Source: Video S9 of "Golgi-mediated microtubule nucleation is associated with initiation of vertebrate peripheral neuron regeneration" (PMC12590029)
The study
The authors dissect dorsal root ganglia from adult rats and dissociate them into single neurons, which cuts their axons. They then culture the cells and ask what the Golgi, microtubules and the Golgi-associated scaffold protein AKAP9 do after this injury.

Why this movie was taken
It is the control for a CRISPR knockout of AKAP9. The neuron expresses GFP-GPI (green), which labels cell membranes. Magenta is the channel used for the blue fluorescent protein carried by the knockout construct; the control cell is described as not transfected with that construct. Single-panel widefield time-lapse, deconvolved, 40x objective, stated as 48 to 64 h after injury. The methods give one image every 10 to 20 min for this type of movie; the exact interval is not stated. No clock or scale bar is visible in the frames seen.

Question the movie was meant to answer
How do the shape and extensions of an injured neuron without the AKAP9 knockout construct behave over this period?

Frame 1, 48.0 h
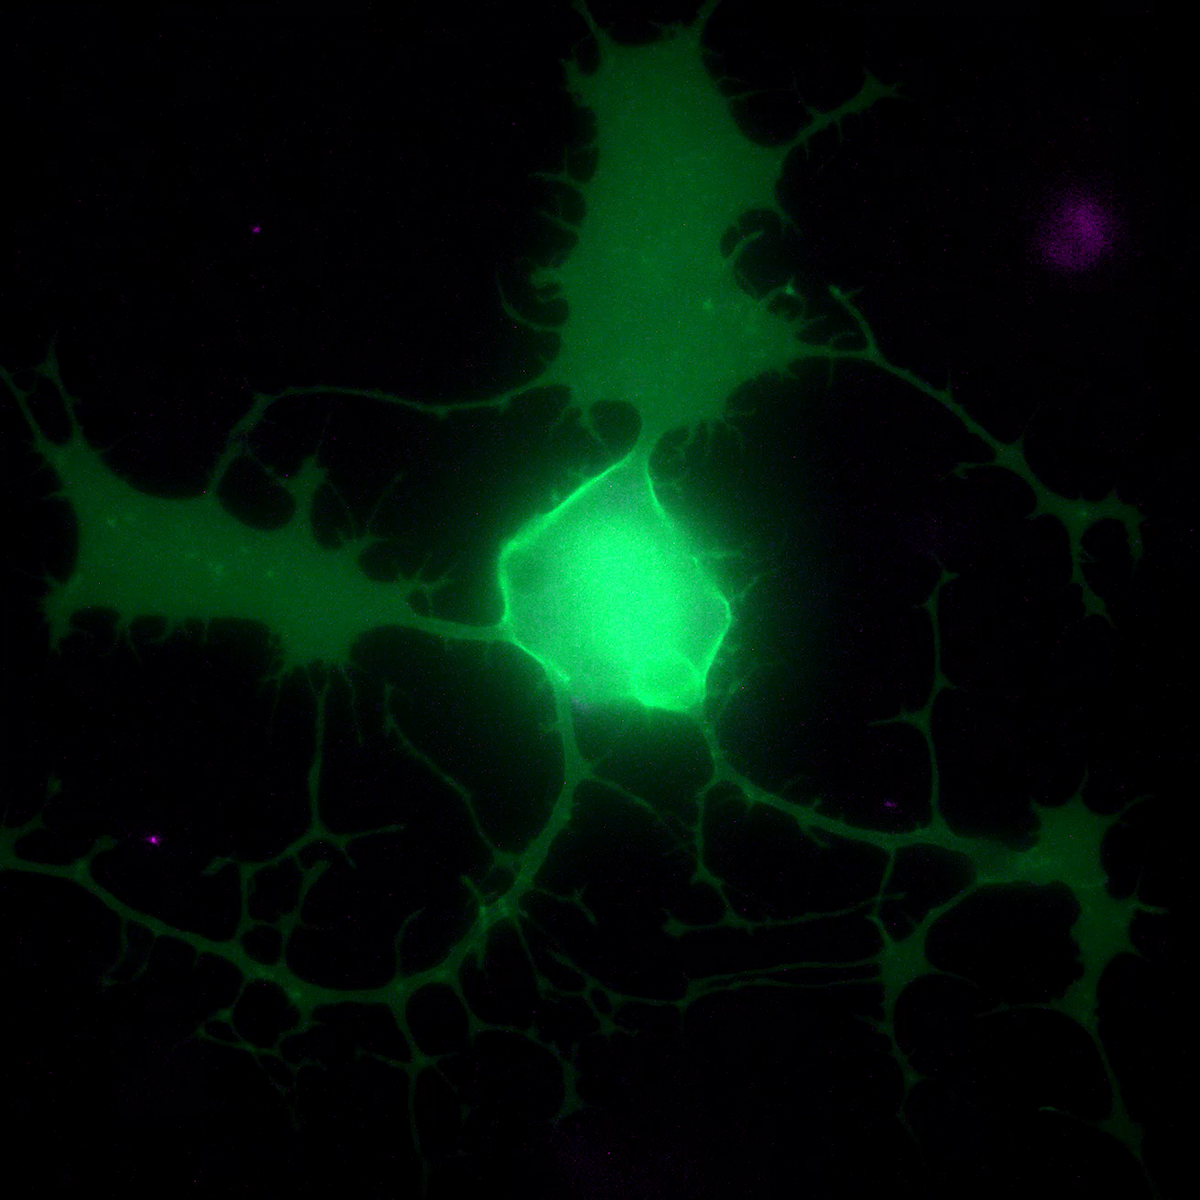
This is a single adult sensory neuron rebuilding its arbor two days after dissociation cut off its axon. In the ganglion such a neuron has one stem axon that splits toward the periphery and the spinal cord. Here it is multipolar: at least four processes leave the soma, two opening through narrow necks into broad, flat sheets, and two running on as thin, branching neurites.

GFP-GPI is made in the ER, passes through the Golgi and is anchored in the outer leaflet of the plasma membrane, so it outlines the whole cell surface. The soma probably looks brightest because it is thick and its membranes overlap in widefield. Growth needs this membrane supply, microtubules to extend and support the neurites, and actin at their edges. AKAP9 is known from other cells to anchor microtubule nucleation at the Golgi; this control should show how the arbor behaves without the knockout construct. Neither Golgi nor microtubules are labelled.

The neuron appears to be in a growth state: filopodia-like spikes fringe the sheets and neurites, and side branches are numerous. The sheets resemble very large growth cones, but one frame cannot show whether they are advancing. The soma lacks a clear construct signal, and the rounded bulge at its edge could be a bleb or an adjoining cell.

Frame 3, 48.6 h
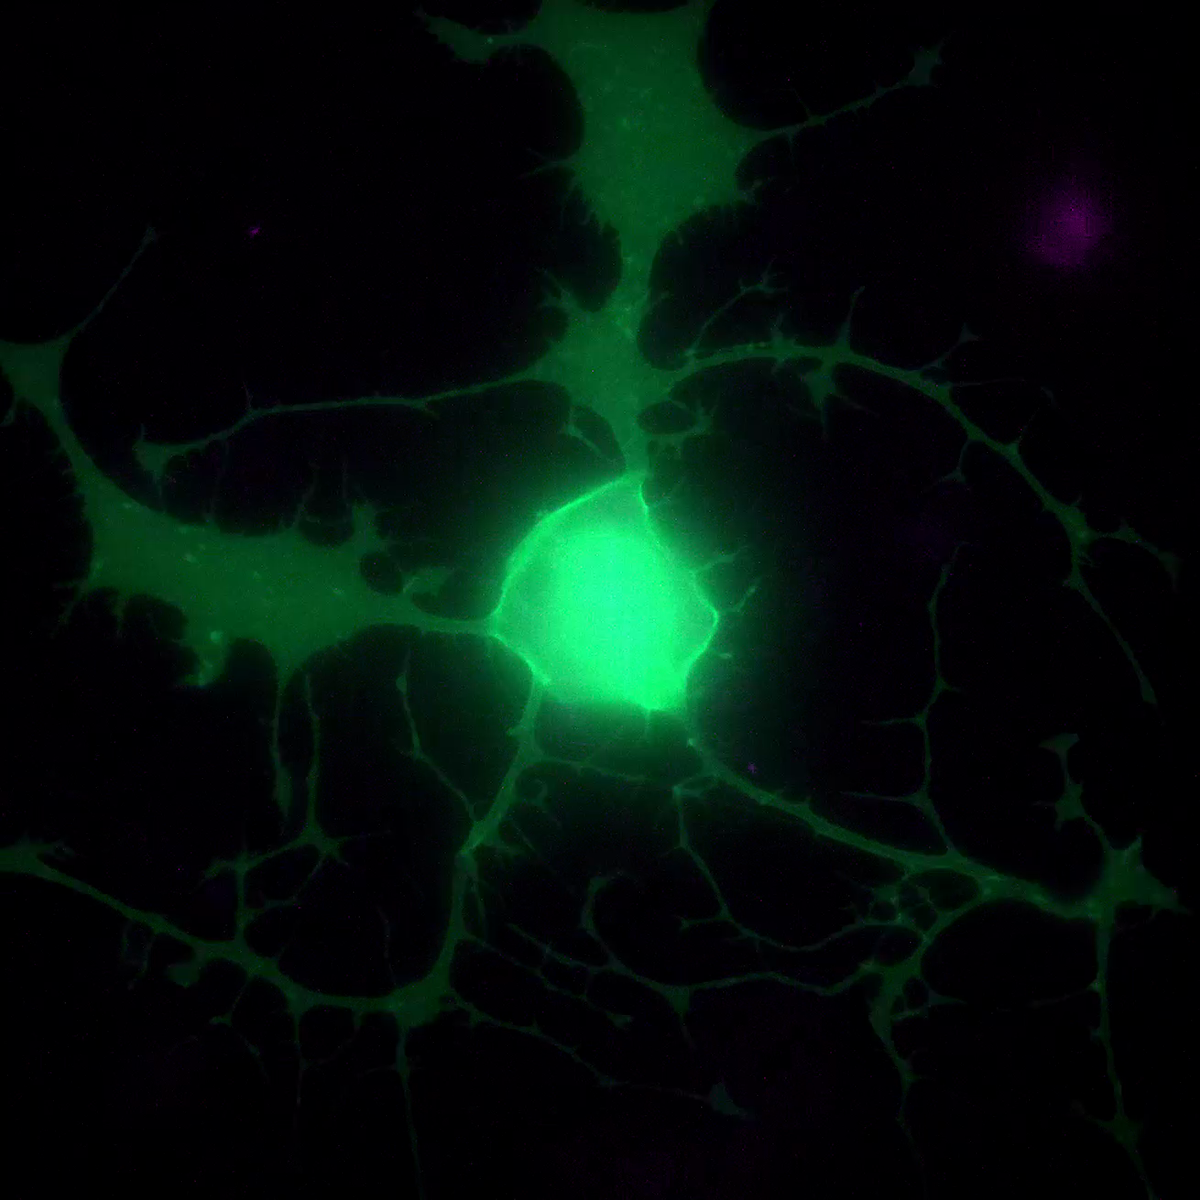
The neuron is converting its broad sheets into neurites, and this supports reading them as giant growth cones. The largest sheet shifts away from the soma: its front passes out of view while its rear narrows stepwise into a neck, leaving a smaller flat node near the soma. The two side branches stay rooted in that node, so part of the growth cone's territory becomes a branch point. Probably actin-rich edges withdraw at the rear while microtubules bundle into a shaft, though neither is labelled, and the front's full advance cannot be measured.

Remodelling is local. The second sheet slims and sends its outer projection into a thicker process ending in a small fan, while a new thin process leaves its flank. The growth cone beyond the opposite neurite shrinks, with a branch now beside it. Some fine side branches disappear and others lengthen, so exploration and pruning run together. The soma's bulge is no longer distinct, which fits a resorbed bleb but could reflect brightness or focus.

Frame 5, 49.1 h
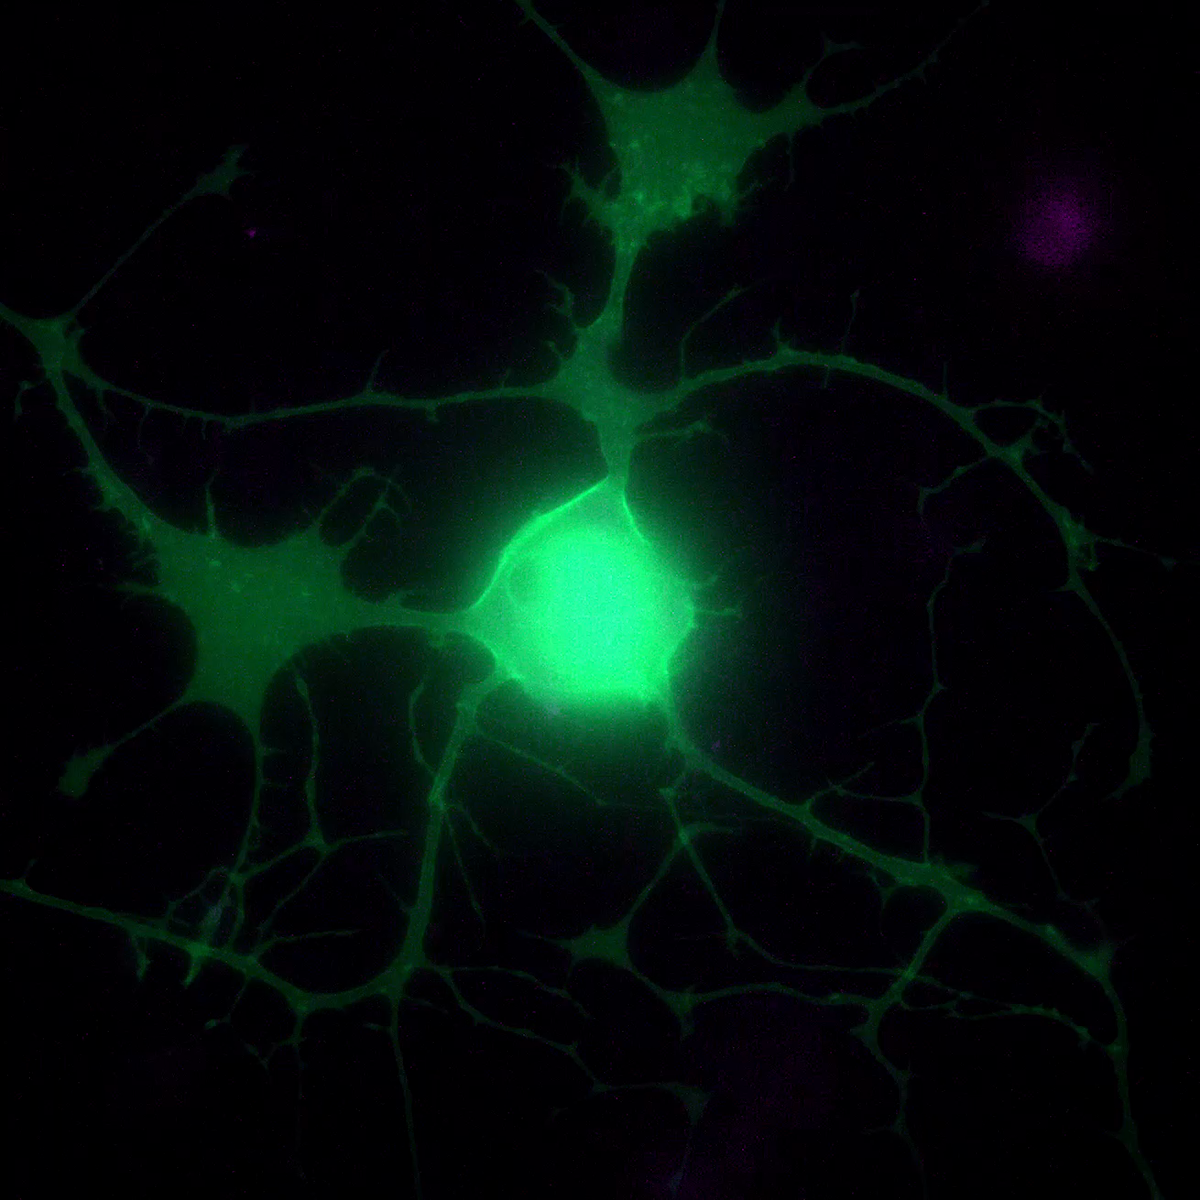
The neuron is condensing flat membrane into a few cable-like neurites while its tips keep advancing. The largest sheet, whose front is now back in view, has a concave outer edge drawn into three processes, and its rear neck has lengthened. The earlier reading of a shifting growth cone therefore needs correcting: the sheet is also contracting from the front and dividing into branches. The second sheet likewise narrows into a shaft at its outer end, while two processes grow from its lower side, one tipped with a small growth cone.

Sibling neurites also meet: a branch from the node above the soma reaches the second sheet's outer shaft within about 15 minutes and stays. Overlap in widefield cannot distinguish adhesion from crossing.

Elsewhere a lacework of fine branches resolves into a simple fork, and a distal fan shrinks. The soma shifts slightly toward the second sheet while neurites straighten, probably reflecting actomyosin tension, with microtubule bundling stabilizing the shafts.

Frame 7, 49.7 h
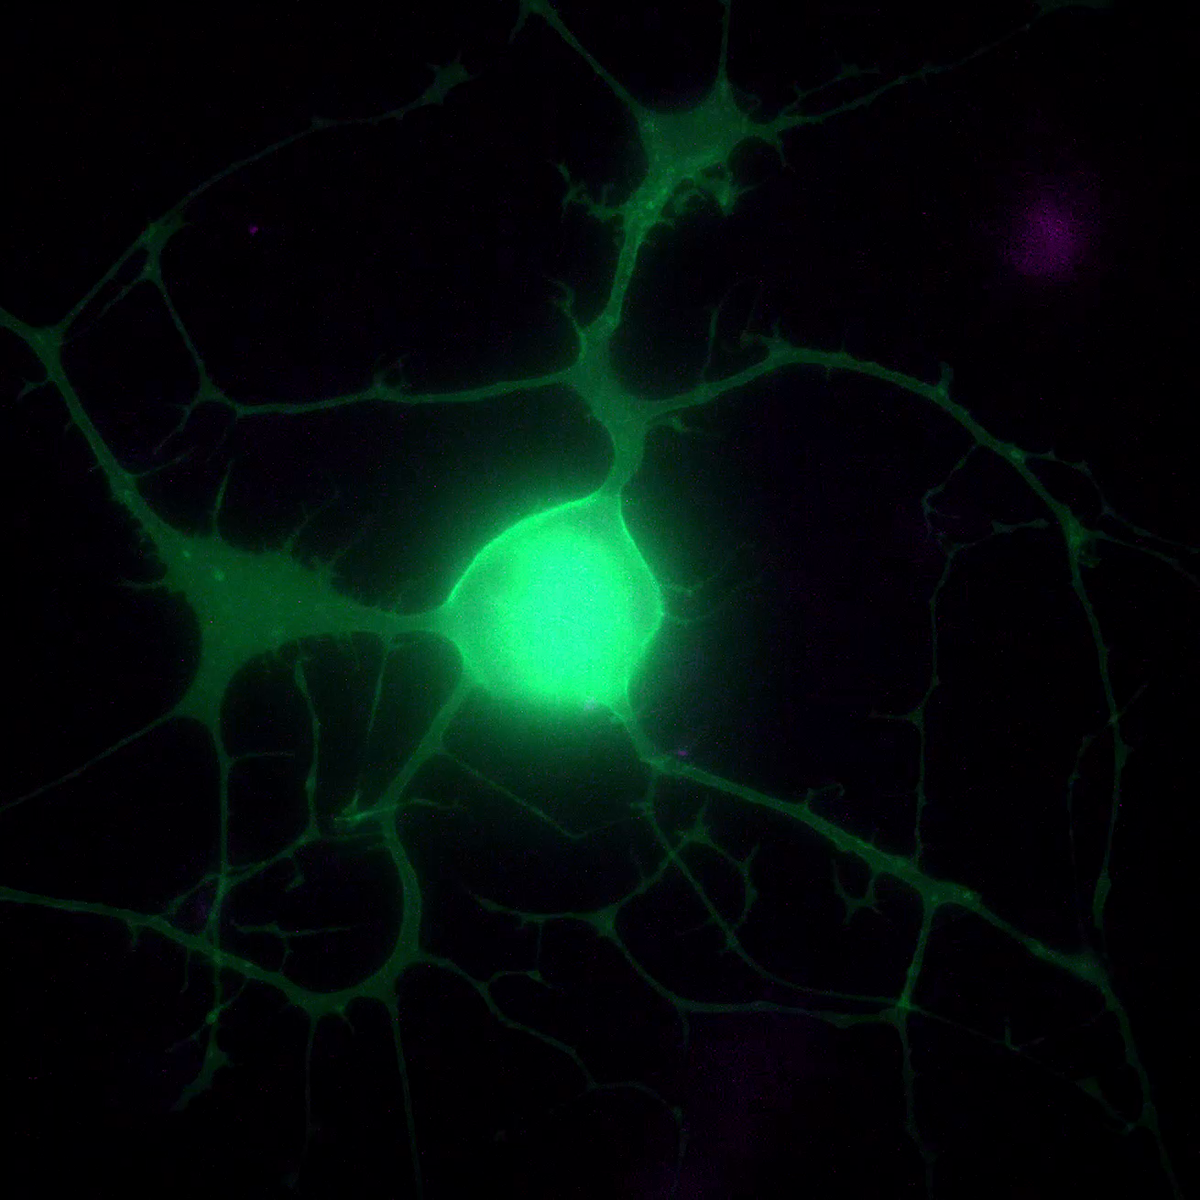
The neuron keeps shrinking its flat sheets into shafts while selected tips advance. The largest sheet narrows to a small node trailing ragged edges, probably where adhesions release last. From the second sheet's side, one lower process leaves view by 49.4 h, while another crosses a sibling neurite and carries its growth cone beyond it, so contact does not always stop growth. The thin neurite beyond this sheet advances by about one soma diameter.

The branch from the node above the soma no longer meets the sheet's outer shaft. Its junction has moved out along the thin neurite, now kinked there. Contrary to the earlier "stays", this contact was mobile; the shared kink favours adhesion with zipper-like sliding under tension, though the branch may have regrown.

On the opposite side, the curved neurite's tip extends toward its lower neighbour, and a thin ascending branch reaches its shaft. The soma drifts further toward the second sheet as the neurite beneath it bends the same way, probably reflecting unequal pull from adhered processes.

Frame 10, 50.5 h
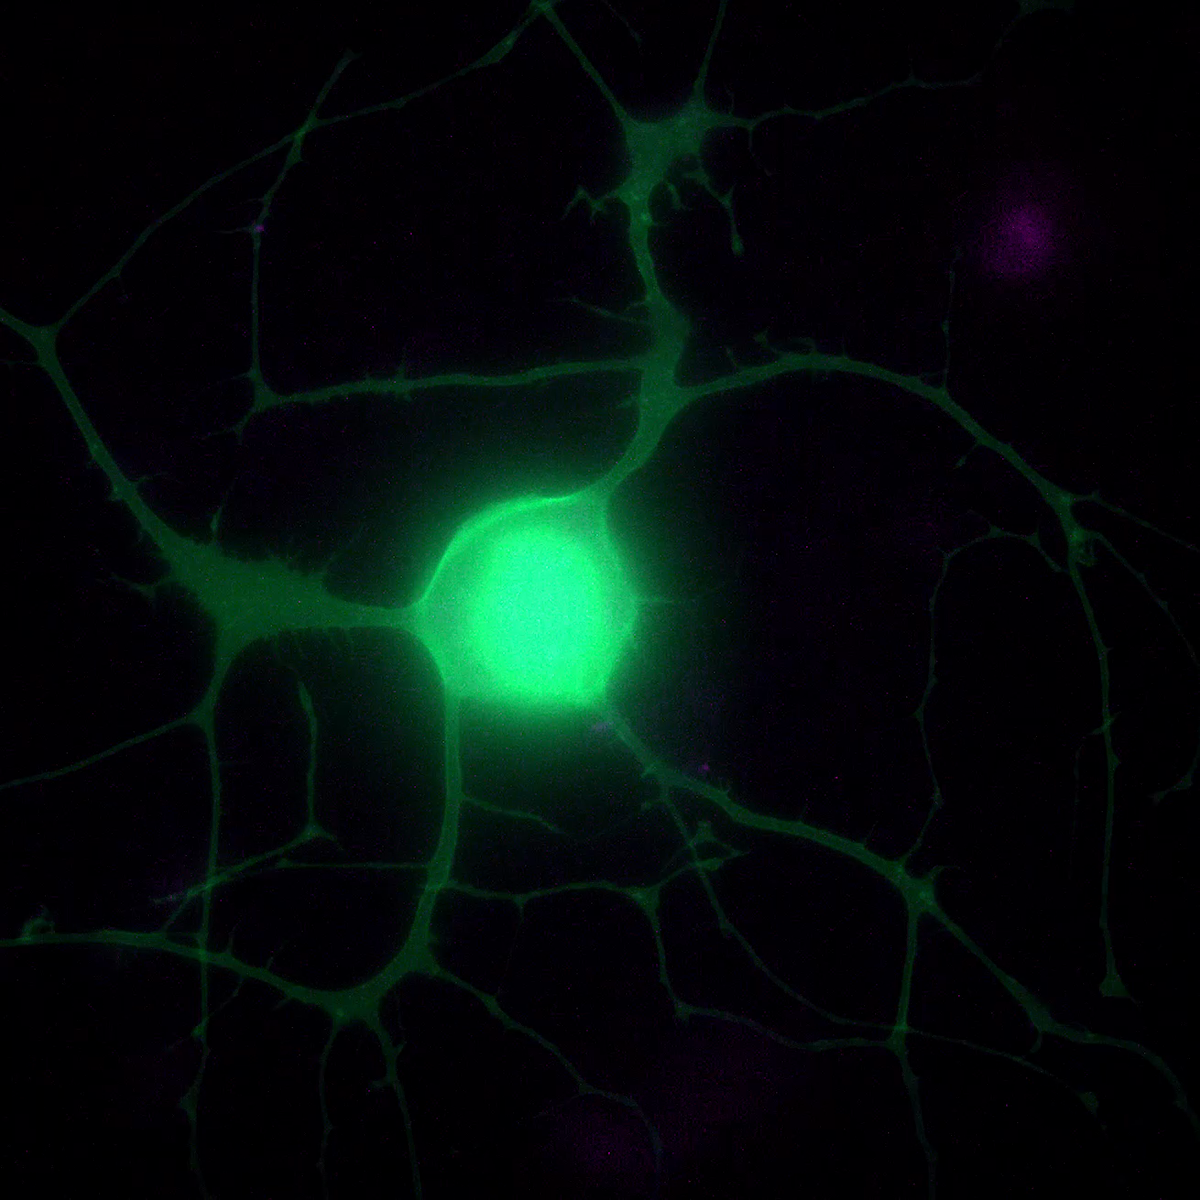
The neuron is pulling its arbor into straighter cables while a few tips keep growing. The soma moves further toward the second sheet, the process beneath it loses its bend and side spikes, and the neck above lengthens into a slanted shaft. This fits a shifting balance of tension, probably from actomyosin in adhered processes. Both sheets slim, and the second loses most spikes on its upper flank.

Growth continues selectively. A new side branch rises from the curved neurite to over half a soma diameter, and the growth cone that crossed its sibling extends to the edge of view. The thin neurite's tip meets a process from the former largest sheet by 49.9 h and stays.

The mobile branch near that neurite has a nearly free tip at 49.9 h, then meets it farther out and extends past it, so regrowth and crossing now explain it better than zippering. Another branch bridges to the process below the soma, while the curved neurite's tip separates from its neighbour, so contacts form and break.

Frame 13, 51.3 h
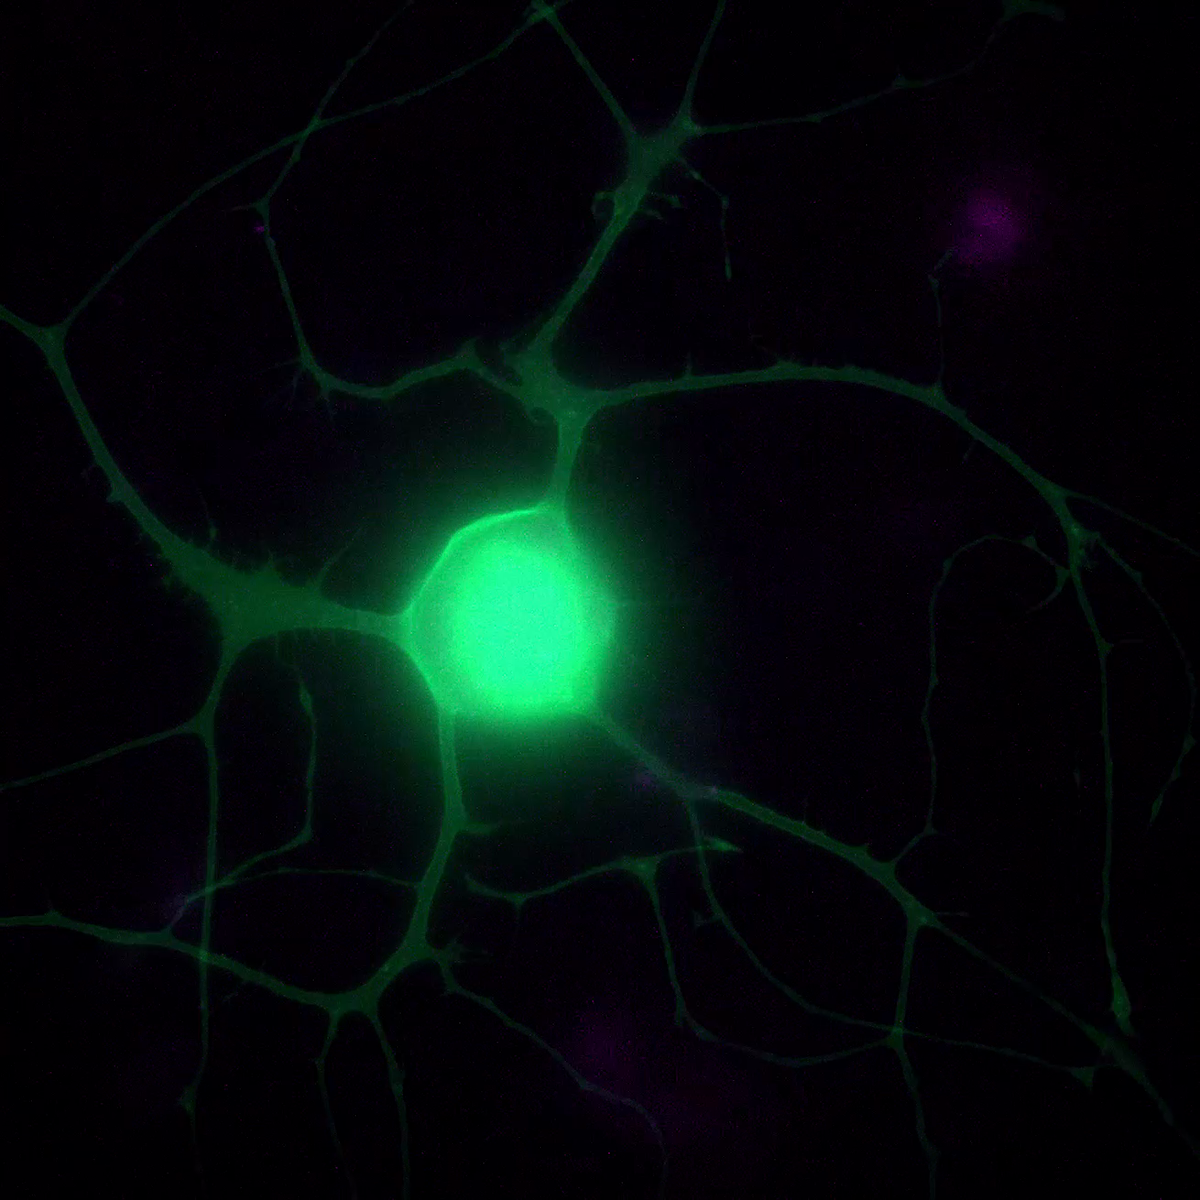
The neuron is shifting the force balance at the branch point above the soma. This node swings about half a soma diameter toward the second sheet, its neck shortens and straightens, and the shaft above becomes a straight slant. The branch on that side does not look like the puller: its outer corner comes inward first, by 50.8 h, and the branch then bends sharply beside the node. That fits a released adhesion followed by slack, with pull probably coming from the soma and the upper shaft. The curved neurite pays out instead, lengthening between the node and its stationary side branch, by stretch or added material.

Growth continues at tips despite this. The slackened branch's far end advances past the thin neurite and out of view, further supporting crossing. The lower neurite's shaft thins as its flattened swelling moves outward. Below the soma, the bridging branch loses its contact by 51.3 h and ends freely, while the second sheet slims further.

